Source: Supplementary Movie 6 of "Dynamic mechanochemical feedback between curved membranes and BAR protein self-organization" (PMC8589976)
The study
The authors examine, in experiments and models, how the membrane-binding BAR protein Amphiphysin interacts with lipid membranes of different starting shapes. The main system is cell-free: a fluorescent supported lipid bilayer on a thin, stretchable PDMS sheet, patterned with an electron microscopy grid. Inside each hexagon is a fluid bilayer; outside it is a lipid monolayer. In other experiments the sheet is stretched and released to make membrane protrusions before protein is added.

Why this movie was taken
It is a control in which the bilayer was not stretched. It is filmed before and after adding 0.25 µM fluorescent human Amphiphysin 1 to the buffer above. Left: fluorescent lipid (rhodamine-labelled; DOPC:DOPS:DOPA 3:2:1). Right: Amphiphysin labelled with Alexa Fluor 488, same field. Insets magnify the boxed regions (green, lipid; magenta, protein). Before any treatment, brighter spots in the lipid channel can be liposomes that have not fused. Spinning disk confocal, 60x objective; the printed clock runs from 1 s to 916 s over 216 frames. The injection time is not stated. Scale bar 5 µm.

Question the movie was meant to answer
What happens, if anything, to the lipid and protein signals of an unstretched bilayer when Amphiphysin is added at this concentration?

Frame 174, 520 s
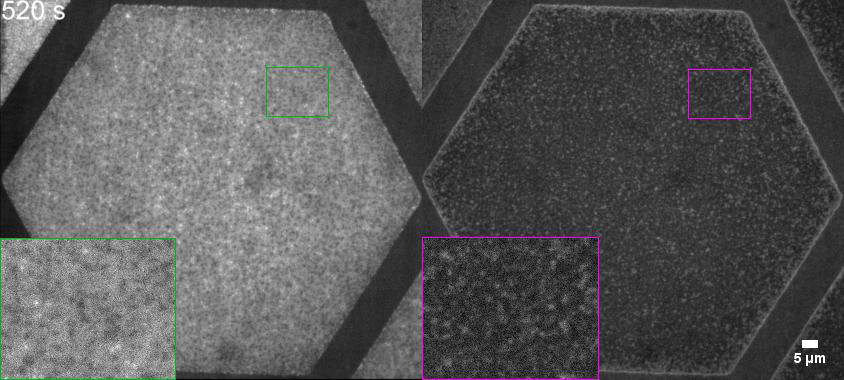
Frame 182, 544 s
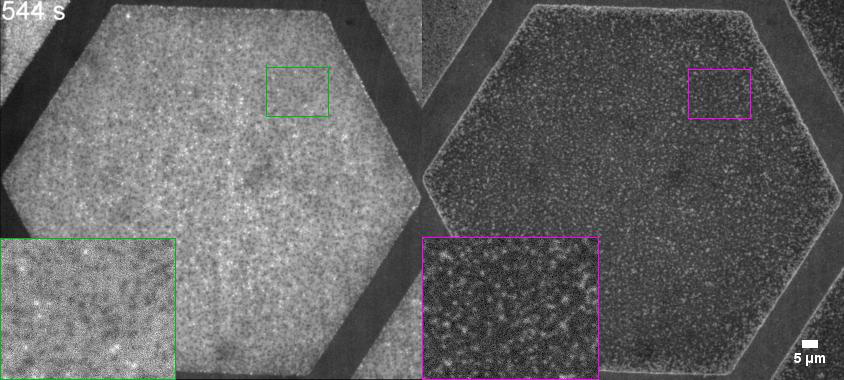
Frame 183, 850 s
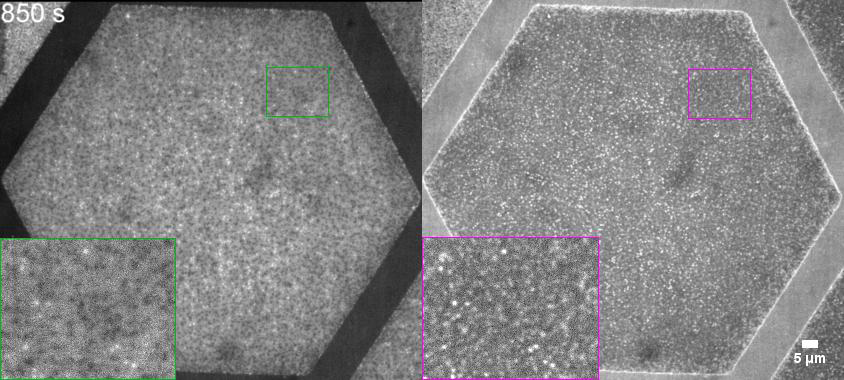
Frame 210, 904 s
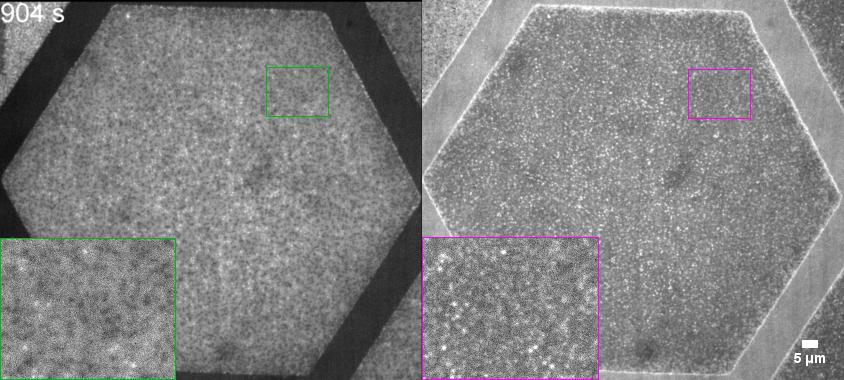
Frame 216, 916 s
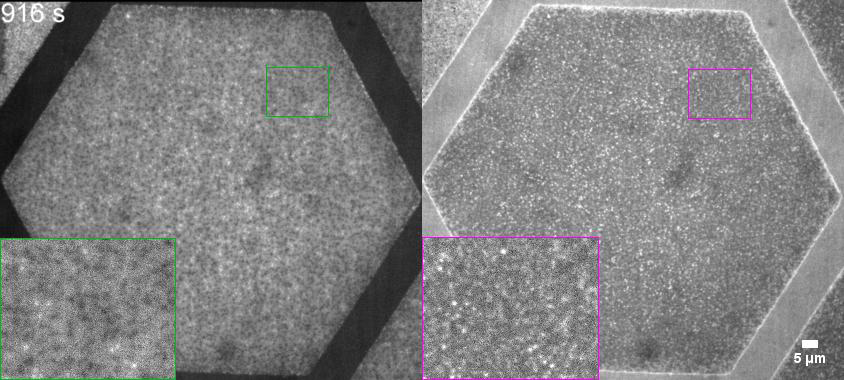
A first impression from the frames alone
The brightest protein sites switch from dim lipid to liposome-like lipid spots. Across the gap fewer than half of the puncta keep their earlier sites, although more than four-fifths did over shorter intervals, and the brightest puncta now sit on bright lipid spots avoided at first. The liposome-like spots had begun to gain protein by 493 to 544 s, so the change was probably under way before the gap. Inference: there may be two site classes, a quickly filled one of limited capacity (defects) and a slower, larger-capacity one (liposome surface). Liposomes could also load cooperatively once local density passes a threshold, or some bright spots could be new membrane buds. The gap, and a possible change of focus or acquisition settings across it, limit certainty.

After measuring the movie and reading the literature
Membrane protein fills dim patches first, liposomes later
In one film of an unstretched artificial membrane, a curvature-binding protein first gathered where the membrane dye was dim, and minutes later was brightest at bright lipid spots (probably leftover liposomes) that it had at first passed over, while most of the early spots stayed visible.

No control image at the late settings, no replicate and no recording between 544 and 850 s exist, so the cause of what follows is untested. What is seen comes from one film of one hexagon.

Amphiphysin was added to an unstretched bilayer carrying bright lipid spots. Early protein puncta sit on lipid that was dim before injection (z -1.34); 0 of the 60 brightest lie on a pre-injection bright spot. After the gap 37 of 60 do, against 4% by chance, and 23 of 60 do not. The lipid-protein correlation moves from -0.60 to +0.27.

'Switch' overstates it. Only 42% of the brightest late puncta were puncta just before the gap, but 73-85% of earlier bright puncta are still detected afterwards. Bright lipid sites are added and overtake old ones.

The picture did not move: lipid drift is at most 0.35 px in sampled frames, the channel offset is unchanged, and the lipid pattern matches equally in frames 182 and 183. The change also began before the gap: 90% of 72 bright spots are protein-positive by 535-544 s, from 26% at first. The initial avoidance at those spots is weak, just beyond random. When the injected plume lifts the protein channel above its display floor, no lipid pattern appears, so crosstalk is negligible at those settings. After the gap, settings may differ, and late protein follows lipid closely (r 0.82), as crosstalk would. But crosstalk alone would leave the lipid-poor bar dark, and it overtakes the bilayer beside it. Some late crosstalk remains possible.

I favour lipid-dim or irregular patches filling first and membrane-rich spots, probably unfused liposomes, filling later. Identity, limited capacity and cooperativity are inferred. Background protein climbs together with loading, so supply and cooperativity cannot be separated; the authors call bulk diffusion the slowest step. Supply alone does not explain the lag. Lipid at early puncta deepens and spot counts rise, so tearing or budding may contribute.

None of the four other movies opened repeats it. The only one that can test labelled Amphiphysin, stretched and at 0.5 µM, shows bright lipid structures carrying protein in the first unsaturated frame (correlation 0.54). It differs in dose and structure, but the delay is not general.

The source text treats this as a control without reshaping and does not, where read, give the order of binding; Supplementary Fig. 2e,f was not available. The nearest paper opened, PMC9091223, explains supply-limited binding and curvature preference in solution, leaving the order of sites as the new part. It is a real, modest observation with a gap at the decisive moment.

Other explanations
1. Changed acquisition or rhodamine crosstalk after the gap (about 15% as the main cause). For: interval 3 to 2 s, brightness jump, r 0.82, unmixing coefficient 0.64 with R2 0.83. Against: no crosstalk in the pre-gap flash frames; loading begins before the gap; the lipid-poor right bar overtakes the bilayer (protein 143 vs 122; lipid 53 vs 136); protein/lipid ratio among spots spans 0.67-1.37 (5-95%) with reliabilities 0.97-0.99. No control at late settings, so a contribution is not excluded.
2. Lateral shift or lipid focus change (under 5%): against, a check. A protein-channel-only axial change is unmeasured.
3. Cooperative loading past a local density (about 20%). For: ratio slope 0.0026/s over the last 35 pre-gap frames, 0.0067/s over the last 12. Against: bar signal rises at the same time, and the final step coincides with a recovery of image contrast (lipid-spot contrast 22.9 to 32.5).
4. New buds or tears (about 10% as the main cause). For: spots above 12% contrast rise from 105 to 175 bright and 35 to 186 dark, counts sensitive to image contrast; lipid at early puncta deepens from about -11 to -21; Movie 7 goes from about 80 to 470 bright spots. Against: 37 of 60 brightest late puncta are on pre-injection spots. Could account for part of the other 23.
5. Early class is protein on bare PDMS in holes: possible, but the bare bar was slightly below the bilayer early (16 vs 21).
6. Second injection or mixing in the gap: untestable.

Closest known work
Nearest opened: PMC9091223 (passages). Endophilin N-BAR on liposomes in solution: diffusion-controlled association, slower dissociation at high curvature. Same: supply-limited binding, preference for curved liposomes. Differs: another protein, no supported bilayer, no dim sites, no delayed liposome loading. It cites Peter 2004 and Bhatia 2009, which I did not open.
PMC8589976 (source, passages opened): same movie; unfused liposomes and slow delivery noted, order of sites not found.
PMC11799418 (passages opened): endophilin B1 permeabilises charged liposomes, more with packing defects. Differs: no spatial order on a supported bilayer.
PMC11574359 (abstract only): BAR curvature preference on free liposomes. PMC7649350 (abstract only): FBP17 on nanobar-supported bilayers.
Left as new: the order dim-lipid sites first, bright lipid spots later, in this one film. My title/abstract searches found no paper reporting it; they would miss results shown only in figures.

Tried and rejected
Checks failed and gave no results. The first Movie 9 correlation was about zero because its panels are offset by (2, 19) px; redone with the offset fitted on frame 81, which then served as a positive case. Lateral shift and pre-gap crosstalk were tested and rejected. Late/early grey levels are not used as absolute amounts. 'Switch' was rejected because 73-85% of old bright sites persist. New-spot counts are contrast-sensitive and not used as proof of buds. Within 850-916 s the loading ratio is noisy (0.96-1.31) without a clear trend, so no late kinetics were fitted. Neutravidin movies were inspected by eye only.

